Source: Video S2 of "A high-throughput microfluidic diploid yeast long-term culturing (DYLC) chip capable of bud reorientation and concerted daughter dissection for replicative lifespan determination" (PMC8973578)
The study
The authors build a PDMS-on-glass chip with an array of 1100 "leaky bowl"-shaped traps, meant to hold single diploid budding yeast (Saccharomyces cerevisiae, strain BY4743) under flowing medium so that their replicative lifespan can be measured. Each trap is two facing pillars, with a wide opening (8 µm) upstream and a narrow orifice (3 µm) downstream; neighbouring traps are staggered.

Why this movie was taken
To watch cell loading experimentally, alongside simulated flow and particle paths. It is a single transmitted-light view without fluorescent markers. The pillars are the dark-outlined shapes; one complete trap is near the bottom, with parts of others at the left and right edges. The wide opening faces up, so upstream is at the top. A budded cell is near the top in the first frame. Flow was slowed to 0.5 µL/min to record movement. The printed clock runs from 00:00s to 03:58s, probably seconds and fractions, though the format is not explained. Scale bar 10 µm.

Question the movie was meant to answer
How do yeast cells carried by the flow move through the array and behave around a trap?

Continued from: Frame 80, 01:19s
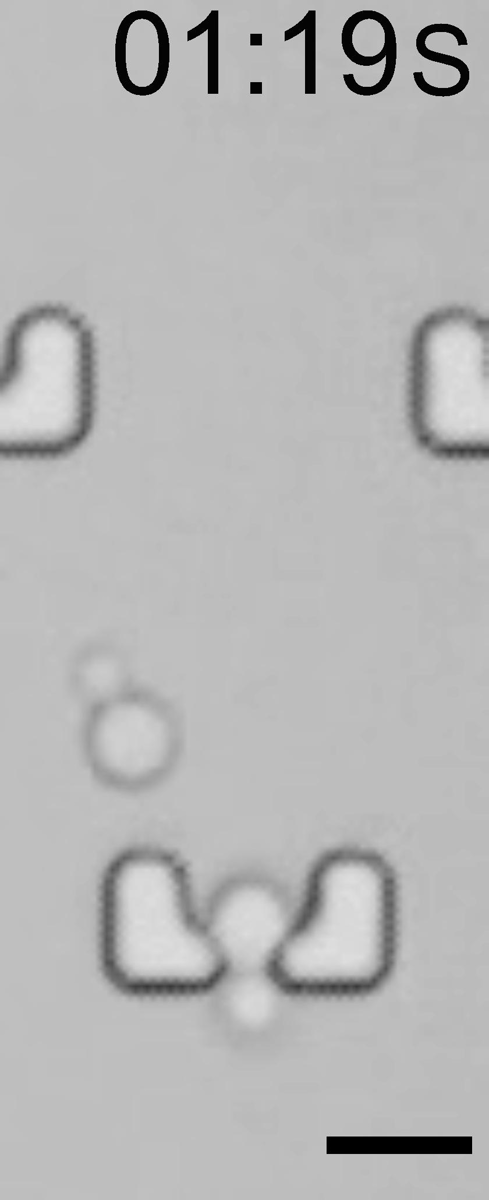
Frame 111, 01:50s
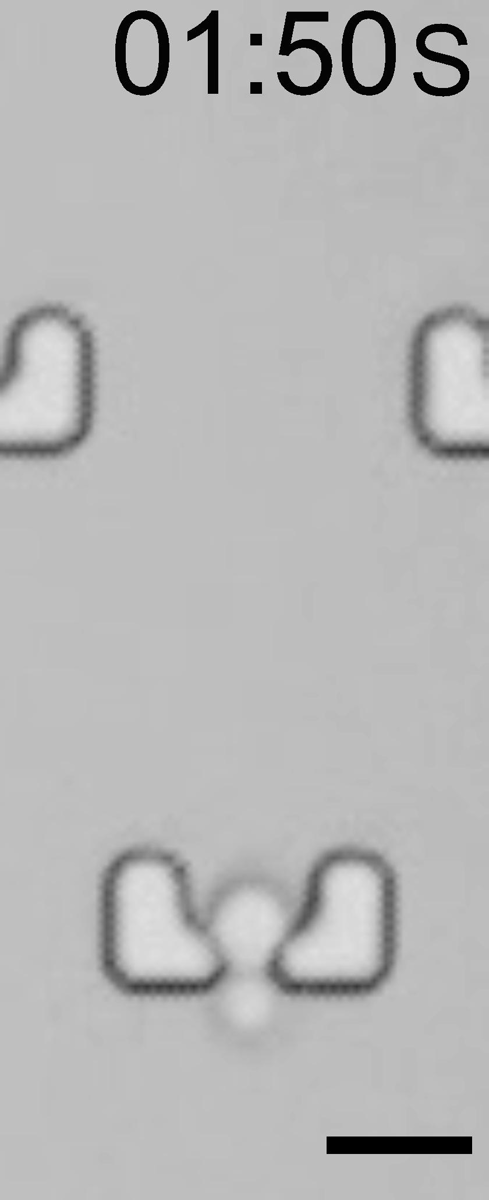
The flow sweeps the second budded mother around the outside of the occupied trap while the first mother stays lodged. The newcomer moves outward to about 12 µm from the trap's axis and skims the pillar's outer face, perhaps grazing it, without sticking. She then curves back behind the trap and leaves downstream. She moves fastest alongside the pillar, about 12 µm per step against 9 µm before and after, as expected where bypassing medium squeezes through a narrower lane. Her inward return suggests that she follows streamlines closing behind the obstacle.

Her bud swings from trailing, through the side away from the pillar, to leading. Drag at the pillar wall probably slows medium beside the mother, while the bud reaches into faster flow; the pair stays joined.

The lodged mother holds position despite this close passage. Her bud softens slightly, probably from a small tilt in depth or a focus change rather than growth or separation.

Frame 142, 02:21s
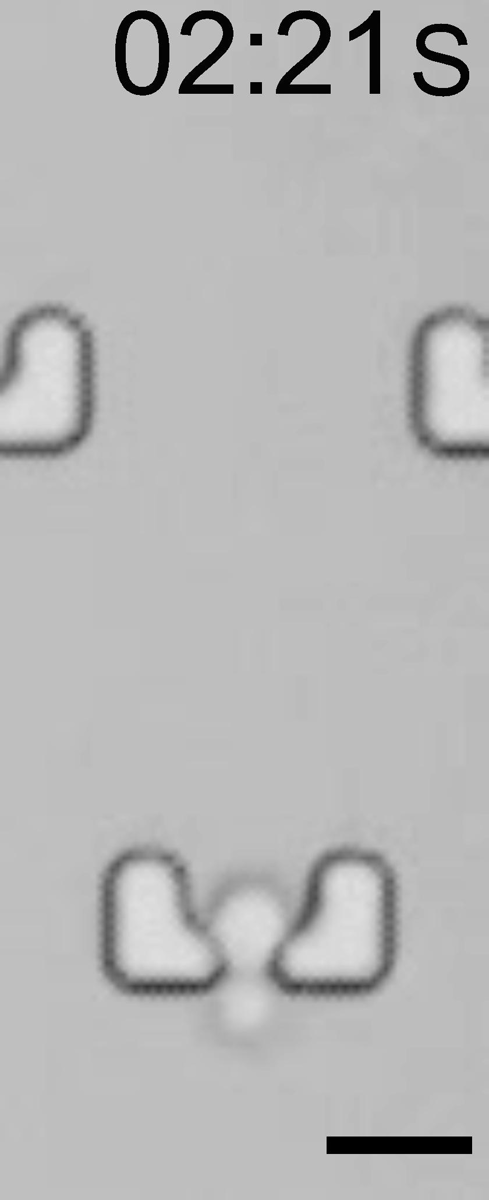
The trapped mother stays seated with no new cell passing, so the steady push of medium alone holds her. She does not slip back toward the mouth or squeeze further through the 3 µm orifice, and any movement is under about 0.1 µm. The clock rolls over at sixty, so if it reads seconds and sixtieths this is only about half a second. It shows stable seating on the loading timescale, but says nothing about retention over a lifespan or about growth.

The bud stays close to the trap's axis but drifts sideways by about 0.2 µm, mostly in small steps during the second half of the interval, while the mother barely moves. This tilts the pair by roughly 2° and fits a rigid, still-joined pair pivoting slightly where the neck sits in the orifice, rather than a daughter coming loose. Small variations in the leaking flow, or slow settling of the mother against the walls, could cause it; nothing in view identifies which. The movement is close to the smallest that can be resolved here.

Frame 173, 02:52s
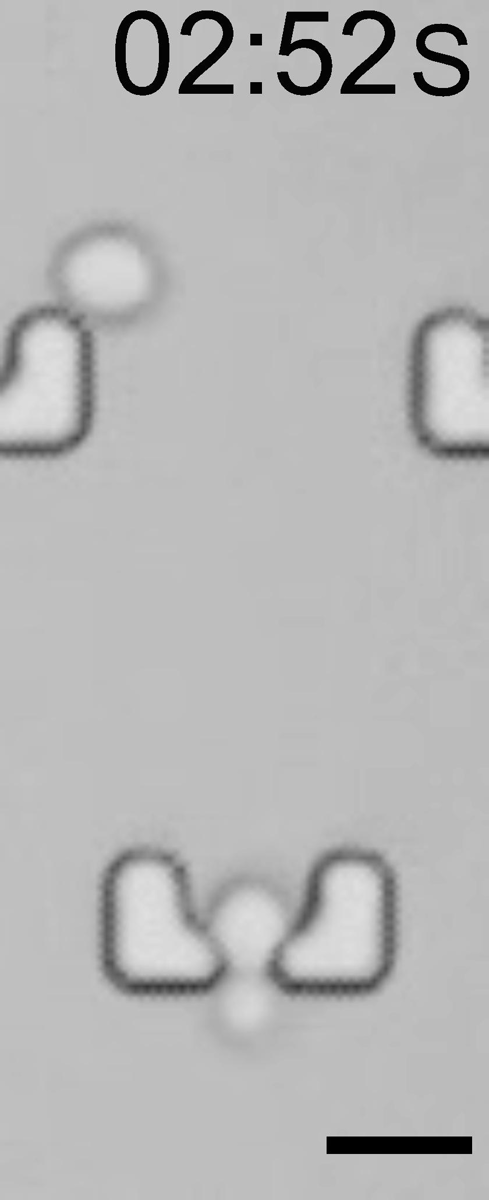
The flow brings in a third cell and starts to divert it around the neighbouring upstream trap, while the first mother stays seated. The newcomer enters only near the end, roughly 5 µm off that trap's axis and thus close to the edge of its mouth. It then moves about 15 µm downstream and 6 µm sideways to the pillar's outer shoulder, where its rim meets or nearly meets the wall. Streamlines spreading around the trap probably carry it outward; whether that bowl is occupied is unknown, because it lies out of view.

This step exceeds the second pair's maximum of nearly 14 µm, suggesting faster flow or a path nearer mid-depth. The cell is slightly oval, about 7 µm across, with no visible bud. It may be unbudded, but the first pair showed that a bud can hide along the line of sight.

The seated mother's bud keeps its slight sideways displacement to within about 0.1 µm, so the small tilt lasts through this interval.

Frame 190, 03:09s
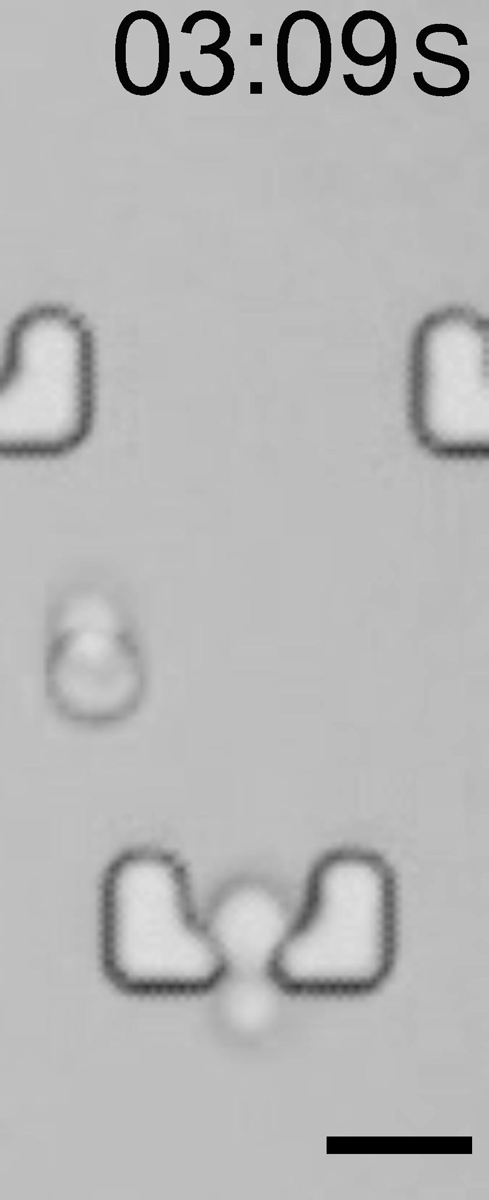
The flow sends two cells past the occupied bowl while the first mother stays seated. The third cell does not stick at the neighbouring pillar: it follows streamlines closing behind that trap, then passes far outside the occupied one and leaves downstream. It covers about 18–20 µm per step, then roughly 24 µm through the narrower lane. Its oval turns lengthwise, so it has rotated; no bud appears.

A fourth, budded pair moves about 3 µm inward while passing the upstream pillar. Below it, about 5 µm off the trap's axis, it turns away and is now nearly 11 µm off, approaching the pillar's outside. The plugged leak and the open space behind the upstream trap could both promote this diversion. Its bud swings from oblique to directly trailing, and the mother's sharper rim suggests a depth tilt.

Both cells far outpace the first pair. A rise in flow would do this, but so would paths nearer mid-depth, and the cells' differing sharpness suggests that they do travel at different depths.

The seated bud moves back by about 0.2 µm early in the interval, undoing its small tilt, so the pair pivots reversibly by a degree or two.

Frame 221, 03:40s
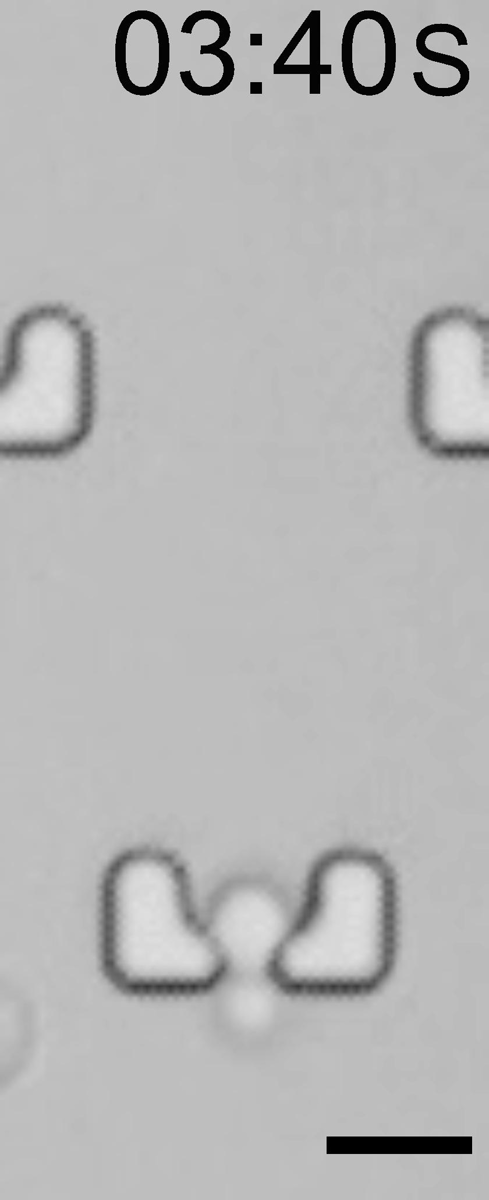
The flow steers two more cells around the occupied bowl while the first mother stays seated, her bud close to the axis. The fourth, budded pair swings out to nearly 16 µm off the trap's axis beside the outer pillar face, then curves back to about 11 µm as streamlines close downstream. Its bud turns from trailing to the side away from the trap, the same sense as in the second pair, consistent with wall drag slowing medium near the pillar.

A fifth, oval cell without a visible bud comes from above the neighbouring trap, slips inward past its pillar about 1 µm clear, and turns outward again below it. It then runs along the outer edge of the view, about 17 µm off the axis, past the level of the occupied trap. It never nears the occupied mouth, so lane entry position probably decides its bypass more than the plugged leak.

It covers about 16 µm in the step past the upstream pillar, slows to 11–13 µm in the open space between rows, and makes its longest step, about 19 µm, beside the occupied trap, as expected where the lane narrows. The third cell covered about 24 µm there, so depth and lateral position probably matter alongside any general rise in flow.

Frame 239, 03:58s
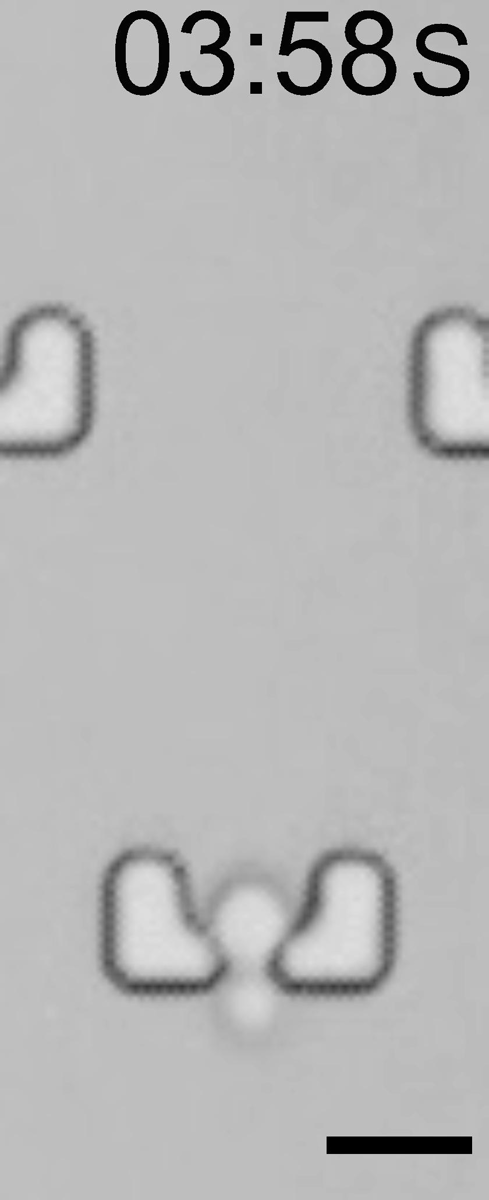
The first mother stays seated to the end of the movie, with her bud through the orifice and close to the axis, so the push of leaking medium still holds the pair. Meanwhile the flow carries away the cell at the outer edge, probably the fifth. In one step it moves about 10 µm downstream and 2–3 µm inward, then leaves still about 15 µm from the trap's axis. This inward drift fits streamlines closing behind the pillar, as with the second and fourth pairs, and the cell does not stick.

Over the whole movie, the one cell that approached on the midline entered and lodged, while four that came later on off-centre paths passed by. Lane position therefore probably decides capture, but with only one entry, and no cell meeting the occupied mouth head-on, exclusion of a second cell remains untested. If the clock reads seconds and fractions, she has been held for about three seconds, which shows loading and early retention but not lifespan-long retention or daughter removal.

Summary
Budding yeast cannot swim, so the medium carries each cell, and trapping relies on the stiff-walled mother being wider than the 3 µm orifice. A budded mother, 5–6 µm across, started upstream nearly in line with the empty bowl (00:00) and drifted down the midline. Her bud turned from trailing to leading by 00:22, as expected if flow speed varies through the channel's depth. The pair slowed near the trap, from 5–6 µm per step to about 3 µm as the bud entered the bowl (00:40). The bud then passed through the orifice and the mother met the sloping walls (00:48). She stayed seated to 03:58, probably pressed there by leaking medium, while her bud swung onto the axis by 01:19 and then wandered by only about 0.2 µm either way. Four later cells, some budded, some with no visible bud, took off-centre paths around the trap between about 01:19 and 03:58. They curved inward behind pillars, and none stuck.

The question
The movie answers this partly. It clearly shows that cells follow the stream, and that a midline cell can enter an empty bowl, slow and lodge (00:00, 00:22, 00:40, 00:48). Her unchanged seat at 02:21 and 03:58 shows early retention, about three seconds if the clock, which rolls over at sixty, reads seconds and sixtieths. It also shows off-centre cells bypassing the trap (01:19–01:50 and 02:52–03:58). Lane position probably decides capture, but only one cell entered. All the bypassing cells seen clearly came after the trap filled; a faint rim at the edge of the view suggests that one cell passed far outside while the bowl was empty (00:00–00:18). Position therefore cannot be fully separated from the reduced leak. Exclusion of a second cell arriving head-on, daughter removal and lifespan-long retention are not tested here. The authors' companion simulation shows occupied traps being bypassed, but that is a model, not an observation of cells.

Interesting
First, the mother lodged with her bud through the orifice. If the bud keeps growing there, it could anchor her until cytokinesis and then be washed away. In a companion movie of the same chip, large daughters projecting through the orifice are swept off and small buds then point downstream. Later buds may emerge elsewhere, since diploid mothers can bud near either pole (PMC3577668); in a related trap, flow turned such buds into the orifice after the older daughter left (PMC8579017). Whether this pair would do the same is a guess. Time-lapse over several divisions, with bud-scar staining and a septin marker, would test it.

Second, the seated pair swung by nearly 10° into line after lodging, then tilted back and forth by only about 2°, so the neck probably bears or passes on small forces. I am confident of the first swing, less so of the later tilts, which are near the measurement limit, and their cause and any effect on division are unknown. A companion movie labels some trapped small buds as swaying and a larger one as fixed, so bud size may set how freely the pair moves. Stepped flow, with tracer beads and imaging of neck septins and division timing, would test it.

Third, budded pairs turned as rigid bodies and stayed joined, so bud size and phase on arrival might influence which end seats first, and therefore which cell-cycle stages load best. This is speculative from one capture. Scoring orientation and capture for hundreds of unbudded, small-budded and large-budded cells, entering at known lane positions, would test it.

